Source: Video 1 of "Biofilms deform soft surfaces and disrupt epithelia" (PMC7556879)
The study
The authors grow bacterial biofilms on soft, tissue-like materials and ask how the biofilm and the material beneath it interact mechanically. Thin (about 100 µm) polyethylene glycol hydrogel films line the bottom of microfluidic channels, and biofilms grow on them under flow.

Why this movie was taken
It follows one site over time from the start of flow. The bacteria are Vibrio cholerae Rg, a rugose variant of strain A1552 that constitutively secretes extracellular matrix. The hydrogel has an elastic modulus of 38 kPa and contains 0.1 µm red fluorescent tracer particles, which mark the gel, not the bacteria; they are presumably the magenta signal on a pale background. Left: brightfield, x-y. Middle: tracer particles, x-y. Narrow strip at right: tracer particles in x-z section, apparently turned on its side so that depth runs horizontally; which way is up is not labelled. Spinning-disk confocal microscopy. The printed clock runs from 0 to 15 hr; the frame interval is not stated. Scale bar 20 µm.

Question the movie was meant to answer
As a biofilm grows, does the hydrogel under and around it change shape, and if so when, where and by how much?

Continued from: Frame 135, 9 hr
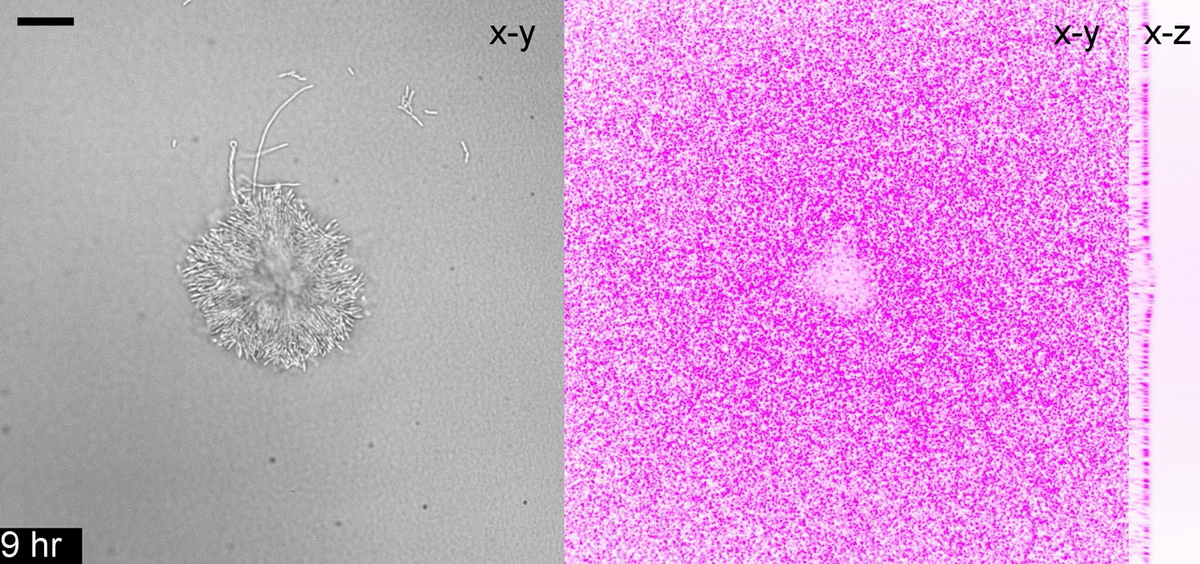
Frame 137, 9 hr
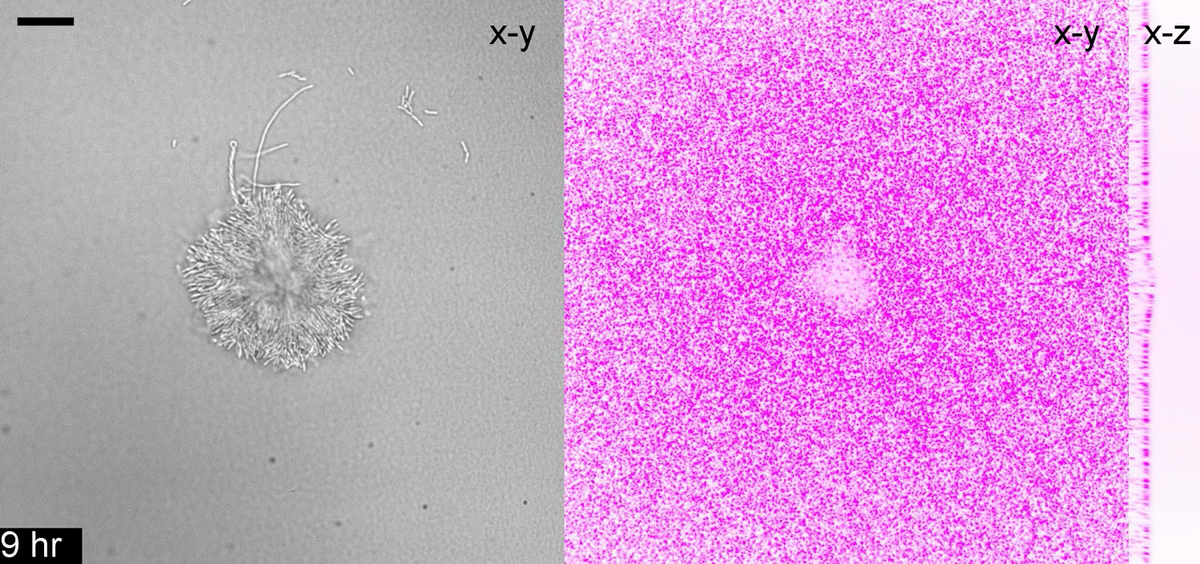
The biofilm and the hydrogel show no change: the crowded core, the outward-pointing rim rods, the curved chain, the hairpin and the satellite cells are all in the same places, and the gel's tracers repeat the same fine pattern. The clock still reads 9 hr, so this is almost certainly the same time point held on screen. It does not show that the deformation has stopped, nor does it independently confirm it.

The held view does offer a weak clue to direction. A few sharp tracers remain inside the depleted area, and in x-z sparse signal lies on one side of the main layer while the layer appears to bow toward the other. If the sparse side is the gel interior, the focal plane now cuts through gel below a raised surface, so the gel is probably bulging up into the biofilm. A clearer x-z profile is needed to test this.

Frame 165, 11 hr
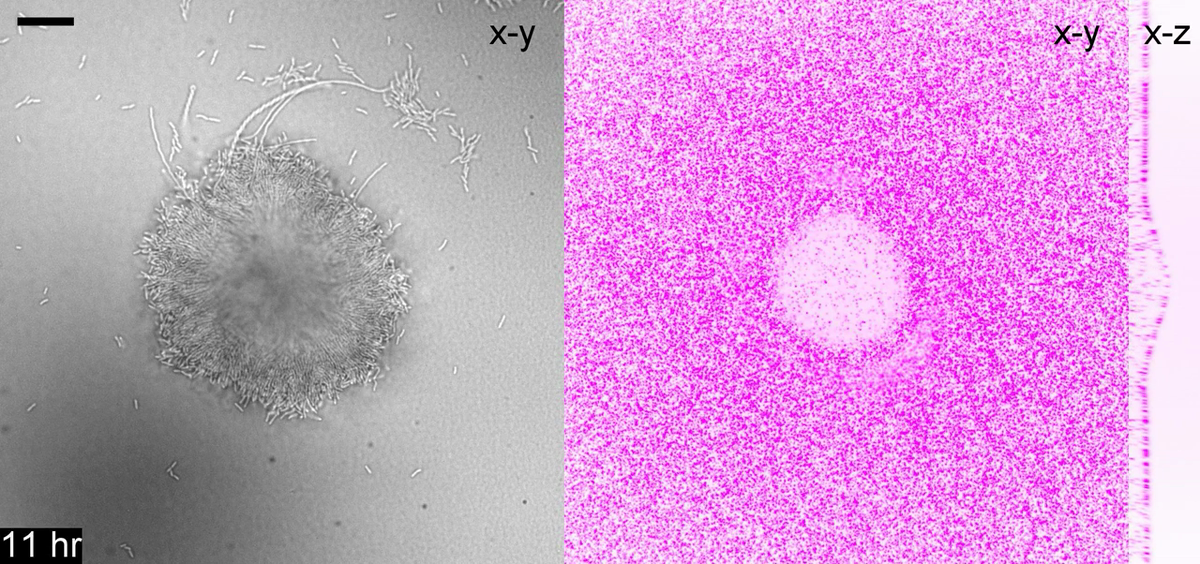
The biofilm is now raising the hydrogel into a smooth dome and spreading it outward. Tracer loss under the core has widened from about 25 to 35 to 50 µm at 9, 10 and 11 hr, and in x-z the layer arcs about 8 µm (if both axes share a scale) toward the tracer-free side. Sparse tracers, probably in deeper gel, lie on the other side and within the depleted disc, so the gel is probably rising into the colony. That disfavours a core simply pressing down.

Tracers on the dome's flanks have moved outward by about 2 to 3 µm, fading to about half a micrometre near the rim. The gel surface is therefore being stretched, not squeezed inward. The compression probably lies in the mat itself, which grips the gel, drags it outward as it grows and lifts it where the crowded core buckles upward. The layer also dips by roughly half a micrometre on each flank, matching faint patches of tracer loss beyond the dome, so a shallow trough has begun.

The colony has widened from about 66 to 97 µm, faster than the earlier 8 to 9 µm per hour. Its area has roughly doubled while the deformed area has quadrupled, so the lifted zone is spreading outward. Rods have newly settled on open gel, and some have divided, without visible deformation there.

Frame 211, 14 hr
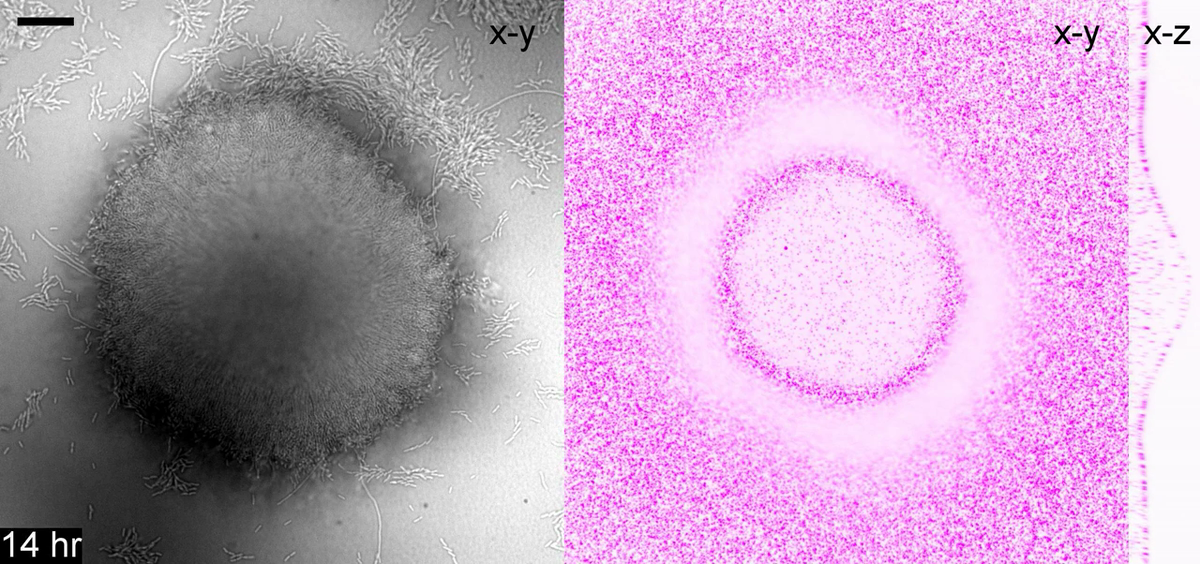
The biofilm has turned the gel's single dome into a dome ringed by a trough. The dome has roughly doubled in height since 11 hr, from about 8 to 16 µm if both axes share a scale. In x-z the layer dips about 2 µm the other way on each flank, and the trough was already a nearly complete ring by 12 hr.

In x-y, a thin in-focus tracer ring marks where the surface crosses the focal plane. Sharp tracers inside it indicate gel interior, while the surrounding band has almost none, as expected if the surface there has sunk below focus. This strengthens the case that the core bulges into the biofilm.

The colony has widened from about 97 to 135 µm. The trough extends to about its rim, so the rim probably presses the gel down while the adherent, compressed core pulls it up. Tracers near the rim have also moved outward by about half to one micrometre, which fits a spreading mat dragging the gel with it. Radially aligned rods fit outward growth. Satellite clusters have multiplied without distinct deformation, so being attached and dividing is not enough. On one side, long filaments from the rim have arched along the gap and merged with a neighbouring mat, lying roughly parallel to the colony's edge.

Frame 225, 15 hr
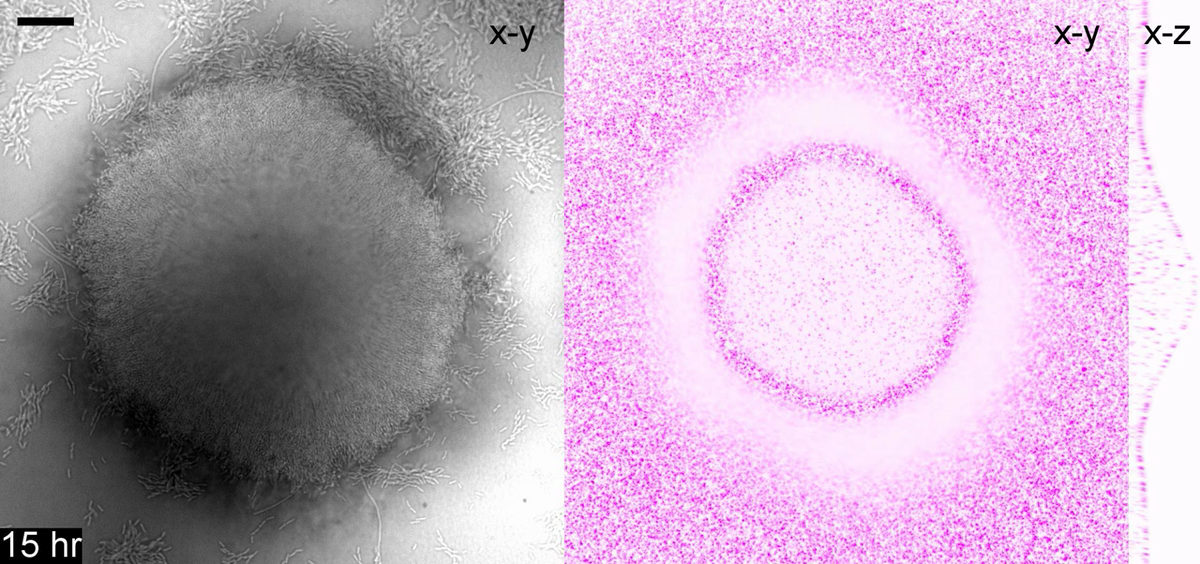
The biofilm is still driving the gel outward and upward, with no sign that the deformation has reached a limit. The midline of the in-focus tracer ring has widened from about 82 to 89 µm, and the dome has risen from about 16 to 18 µm if both axes share a scale. The flanking dip persists, and its tracer-poor band has moved outward with the rim. Sparse tracers still fill the dome, so gel probably continues to rise into the colony.

The colony has widened by roughly 8 µm, less than its recent average of about 13 µm per hour, although one interval cannot establish a slowdown. The advancing rim has nearly closed the gap to the neighbouring mat, where cells lie crowded and largely parallel to the rim. Much of this alignment was there before the gap closed, because the filaments that arched along it already ran that way; compression between the two colonies may have packed them further. The neighbour could resist spreading on that side, but the nearly circular dome suggests that stress still comes mainly from the colony's own growth. The gel beneath the small, distant satellites still shows no distinct deformation.

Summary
The biofilm grows from two attached *V. cholerae* rods whose daughters stay together, presumably through matrix. Early doubling takes about an hour, giving roughly 14 to 16 rods by 3 hr in a flat, open, branched sheet. By 6 to 7 hr the core is crowded, while rim rods still point outward over free gel. Division in the confined core probably builds compression there. The gel moves by no more than a few tenths of a micrometre up to 7 hr, bows by about 1 µm under the core at 8 hr, when the colony is about 57 µm wide, and by about 2.5 µm at 9 hr. A dome about 8 µm high stands by 11 hr, and a dome with a surrounding trough by 12 to 14 hr. Both persist at 15 hr, with no plateau seen. From 9 hr the gel around the core also shifts outward. The best explanation is that an adherent, expanding mat drags the gel outward, is itself compressed, and buckles upward with the gel attached, the core pulling it up and the rim pressing it down. The movie shows the gel's movements; adhesion and stress are inferred.

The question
Yes, the hydrogel changes shape, and the movie answers this clearly for this site. The layer is flat from 0 to 6 hr and only marginally shifted at 7 hr. The 8 hr frame shows the first clear deformation, about 1 µm over some 20 µm under the core, and by 9 hr tracer loss there is about 25 µm across. By 15 hr the midline of the in-focus tracer ring is about 89 µm across, the dome is about 18 µm high if both axes share a scale, and the trough dips about 2 µm near the colony rim. Tracers move outward too, by 2 to 3 µm on the dome's flanks at 11 hr. Gel under small, distant satellites shows no distinct deformation. Direction is only partly answered: tracers inside the dome favour bulging into the biofilm, but the z axis is unlabelled. Hourly sampling places onset near 7 to 8 hr and cannot show whether it was sudden; the mechanism is not tested.

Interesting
1. One rim filament lengthened from about 12 to 27 to 45 µm between 7 and 9 hr without visible gaps between cells, and a neighbouring loop became a hairpin with its two strands wound together. Cells that grow without separating, with their base held, may buckle and twist. I am sure of the lengthening and twisting, less sure of the cause. Membrane staining and minute-scale imaging would test this.

2. At 15 hr, cells between the colony and its neighbouring mat lie largely parallel to the rim. Filaments had arched along that gap since about 10 hr, so the alignment probably began with them and not with contact; flow that swept the filaments round, or later compression, could add to it. Cell tracking in colony pairs with and without such filaments, at different spacings and flow directions, would separate these.

3. A dome this tall has a profile about a tenth longer than its base, and tracers around it move outward, not inward. The gel surface is therefore probably stretched and not drawn in from its surroundings. The outward movement appears in both views; the amount of stretch depends on the scales matching. Tracking tracers in 3D, then removing the biofilm to test elastic recovery, would show how much of it is elastic.

